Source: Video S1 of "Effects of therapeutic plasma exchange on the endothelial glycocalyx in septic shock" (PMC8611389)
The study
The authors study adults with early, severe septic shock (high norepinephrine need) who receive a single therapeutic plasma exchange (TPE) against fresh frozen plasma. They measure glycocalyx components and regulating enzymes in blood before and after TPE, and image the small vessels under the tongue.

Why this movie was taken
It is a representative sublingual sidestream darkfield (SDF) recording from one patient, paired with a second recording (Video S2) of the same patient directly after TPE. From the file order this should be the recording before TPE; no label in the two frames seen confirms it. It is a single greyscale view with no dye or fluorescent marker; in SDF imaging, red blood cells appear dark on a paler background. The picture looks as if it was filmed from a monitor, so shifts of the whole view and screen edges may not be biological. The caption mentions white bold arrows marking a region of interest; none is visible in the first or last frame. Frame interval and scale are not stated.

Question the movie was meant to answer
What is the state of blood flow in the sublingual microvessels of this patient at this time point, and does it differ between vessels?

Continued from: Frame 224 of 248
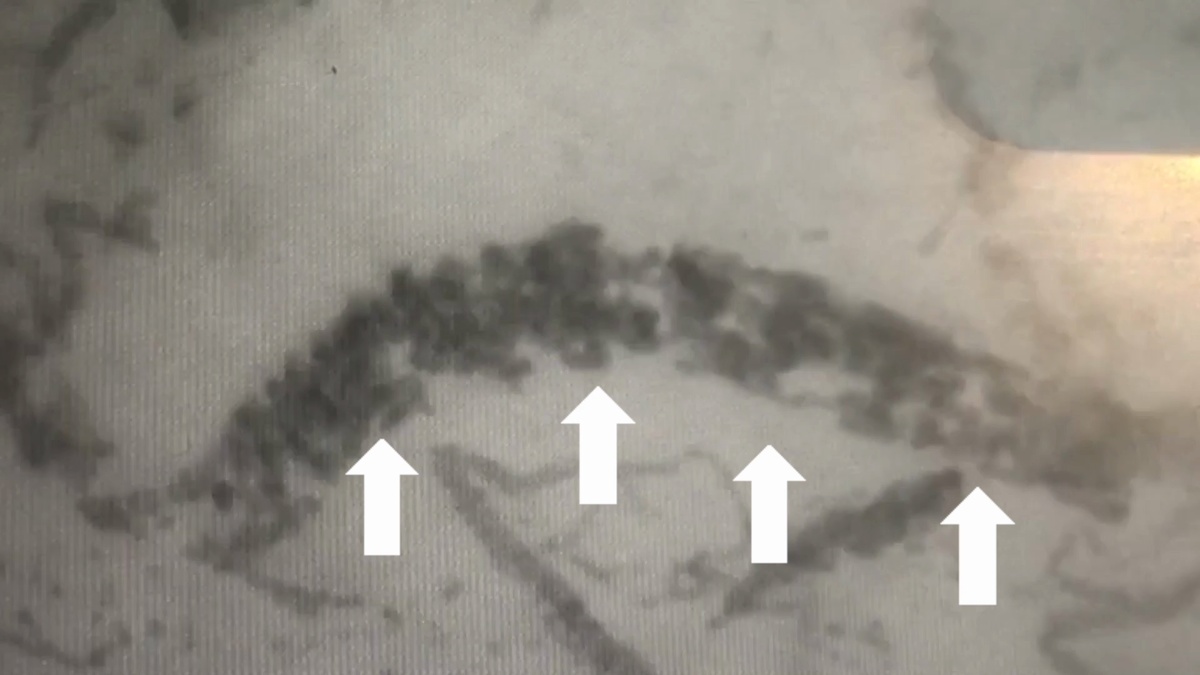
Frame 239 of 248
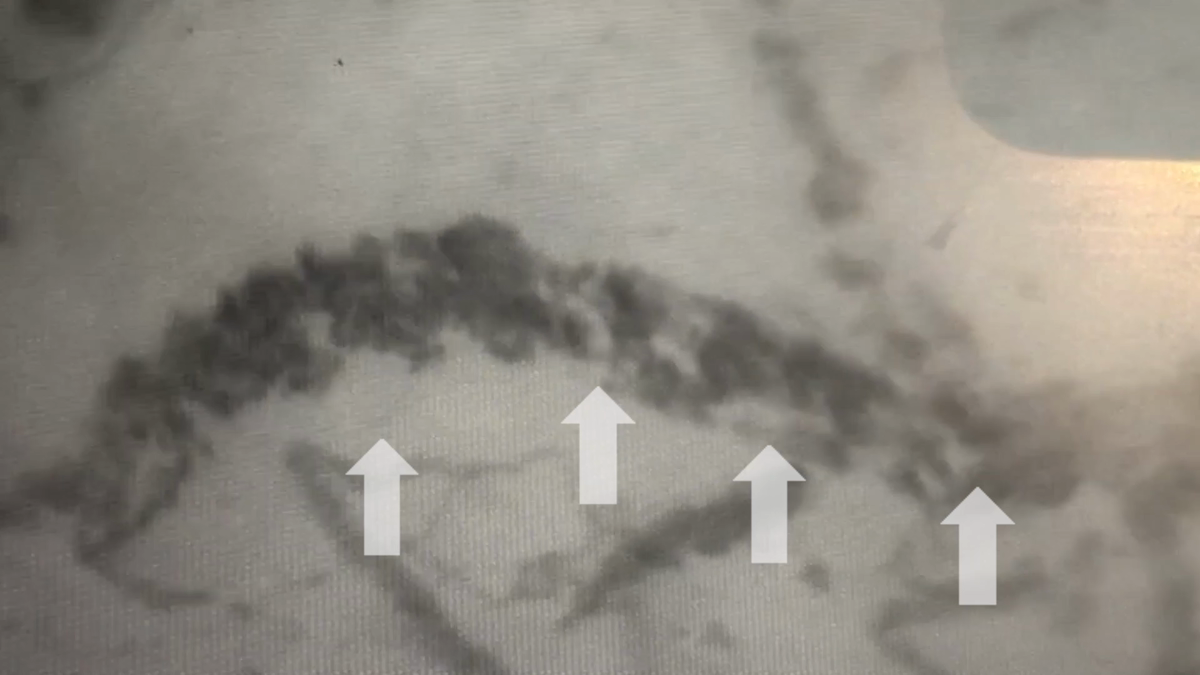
Blood in the arching vessel ends its fourth slip, pauses, then moves downstream again. The red-cell clumps lose another tenth of a vessel width, then keep step with the straight vessel and short segment. As the tissue slides upstream by more than a vessel width, they end about half a vessel width ahead at the crown and 0.9 near the outlet. As in the earlier recoveries, the gain accompanies the slide and briefly outpaces steady flow, as if an opposing pressure were released. The uneven gain and the stable outline of the arch favour real flow over a depth effect.

The aggregates keep their order and the notch behind the crown, so they have again survived to-and-fro shear. At the arch's upstream foot, the thin strand gives way to a broader, darker column, suggesting that red cells are arriving again, although the bend itself is out of view.

The side vessel, now clear of glare, carries separate clumps with long plasma-rich gaps, so uneven filling there is real. Its clumps resume a slow creep toward the outlet. The straight vessel's column restarts slowly too; flow in the capillaries remains unresolved.

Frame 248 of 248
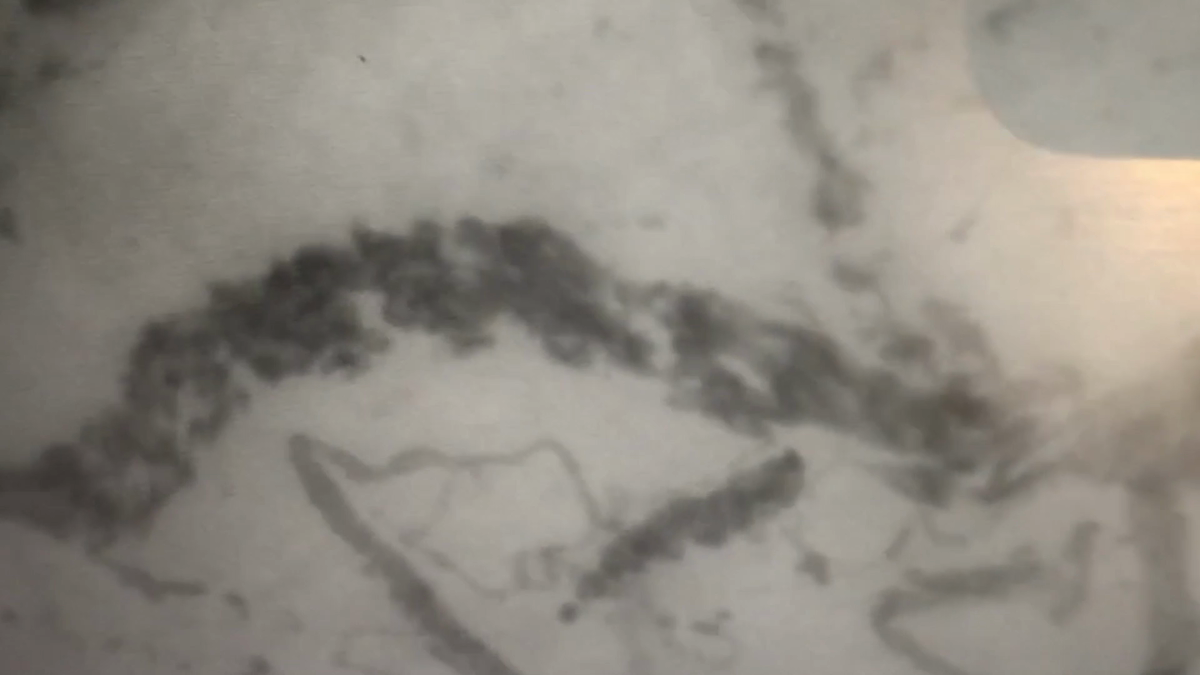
Blood in the arching vessel ends the recording in real forward flow. The red-cell clumps at and past the crown gain about half a vessel width, and more near the outlet, while the straight vessel and short segment only jitter around one position, so unlike the last recovery this gain does not depend on a tissue slide. The pace matches earlier steady spells, so driving pressure is back at its usual low level rather than raised.

At the upstream bend, a broad, porous aggregate replaces the thin strands and joins the dark feeding limb, supporting intermittent supply of already clumped cells. Cells near the outlet again draw into streaks, but the aggregates behind keep their plasma openings.

With the arrows gone, the short segment shows a lobed, tightly packed column with a blunt end near the arch, and the fine capillary reaches its foot.

Overall, both red-cell packing and flow differ between neighbouring vessels. The arch runs slowly with repeated reversals; the smooth straight and curved vessels usually run slower still and drain the same way; the side vessel only creeps; and the short segment is almost stagnant. Capillary flow remains unresolved, and neither glycocalyx loss nor any effect of exchange can be judged here.

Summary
Sublingual capillaries drain into venules, where low pressure lets red cells aggregate if shear is weak. The wide arching vessel carried clumped red cells separated by plasma-rich gaps throughout, while the straight vessel beside it held a smooth column. The straight vessel's blood ran from its capillary-bearing tip into the curved vessel, and the curved vessel, the side vessel and the arch all drained toward one outlet. This converging pattern supports a venular network.

Relative to neighbouring vessels, the arch's clumps moved forward at a low, fairly even pace, about one vessel width every 20 frames, and covered some eight widths at the crown in all. Four upstream reversals interrupted this, at about frames 39–48, 95–105, 153–164 and 218–227, each taking back 0.4 to 0.7 vessel width at the crown. Each began with a downstream tissue slide, and forward flow then rebounded briefly as the tissue returned. Forward flow between slides continued with the tissue nearly still, so it is real transport. The arch kept its outline while its contents retreated, so the reversals are real too.

The aggregates stretched, lost a tether and regrouped without dispersing, which favours reversible aggregation over rigid clot. Frame interval is unknown, so times are frame numbers.

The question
The movie largely answers this. The arch is perfused, but slowly, unsteadily and in aggregates. The authors' caption places the recording before exchange and calls the marked region stasis; what moves here is better described as sluggish, to-and-fro flow. Vessels differ in packing: the arch is clumped beside the smooth straight vessel, while the short segment and side vessel are lobed or beaded (frames 1, 110, 248). They also differ in speed. Faint irregularities in the straight and curved vessels usually moved at about a quarter to two-thirds of the arch's pace. The side vessel's clumps crept at about a quarter of it. The short segment's lobes hardly moved, so it comes closest to stasis. Smooth columns therefore did not mean fast flow. Capillary flow stayed unresolved. The movie alone cannot show glycocalyx loss or an effect of exchange, and the companion recording appears to show a different field.

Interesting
First, the four reversals began 57, 58 and 65 frames apart, each with a tissue slide, and the straight vessel slowed, stopped or slightly reversed with them. Such regularity suggests breathing, which could move the tongue and raise venous pressure together; intrathoracic pressure is known to alter venous return (PMC10394627). Repeated probe pressure is the main rival, since it can slow or stop venular flow (PMC2915944). I am confident of the reversals and their timing, not of the cause. Recordings with measured probe force, ventilator pressure and a cardiac trace would separate these.

Second, red-cell aggregates survived reversals and forward flow, yet stretched and regrouped (frames 56–78, 204–224). Fibrinogen may bridge the cells; in microchannels, plasma from patients with sepsis induced more red-cell clusters than healthy plasma (PMC10073144). I am confident of the persistence, but not of the cause. Aggregometry with the patient's cells and plasma swapped against healthy ones, plus fibrin measurements, could test it.

Third, blood in the short segment was almost stagnant while vessels beside it flowed, although a small bead crept in at its foot (frames 182–209). It may be a poorly driven venular stump or a vessel turning out of the focal plane. I am fairly sure of the near-stasis, less so of the anatomy. Focusing through its blunt end, with longer stabilised recordings, would show whether it drains.

Plasma-rich gaps also opened and refilled at the arch's upstream bend (frames 158–173, 204–248), so red-cell supply may be intermittent, though that bend was often blurred or out of view.

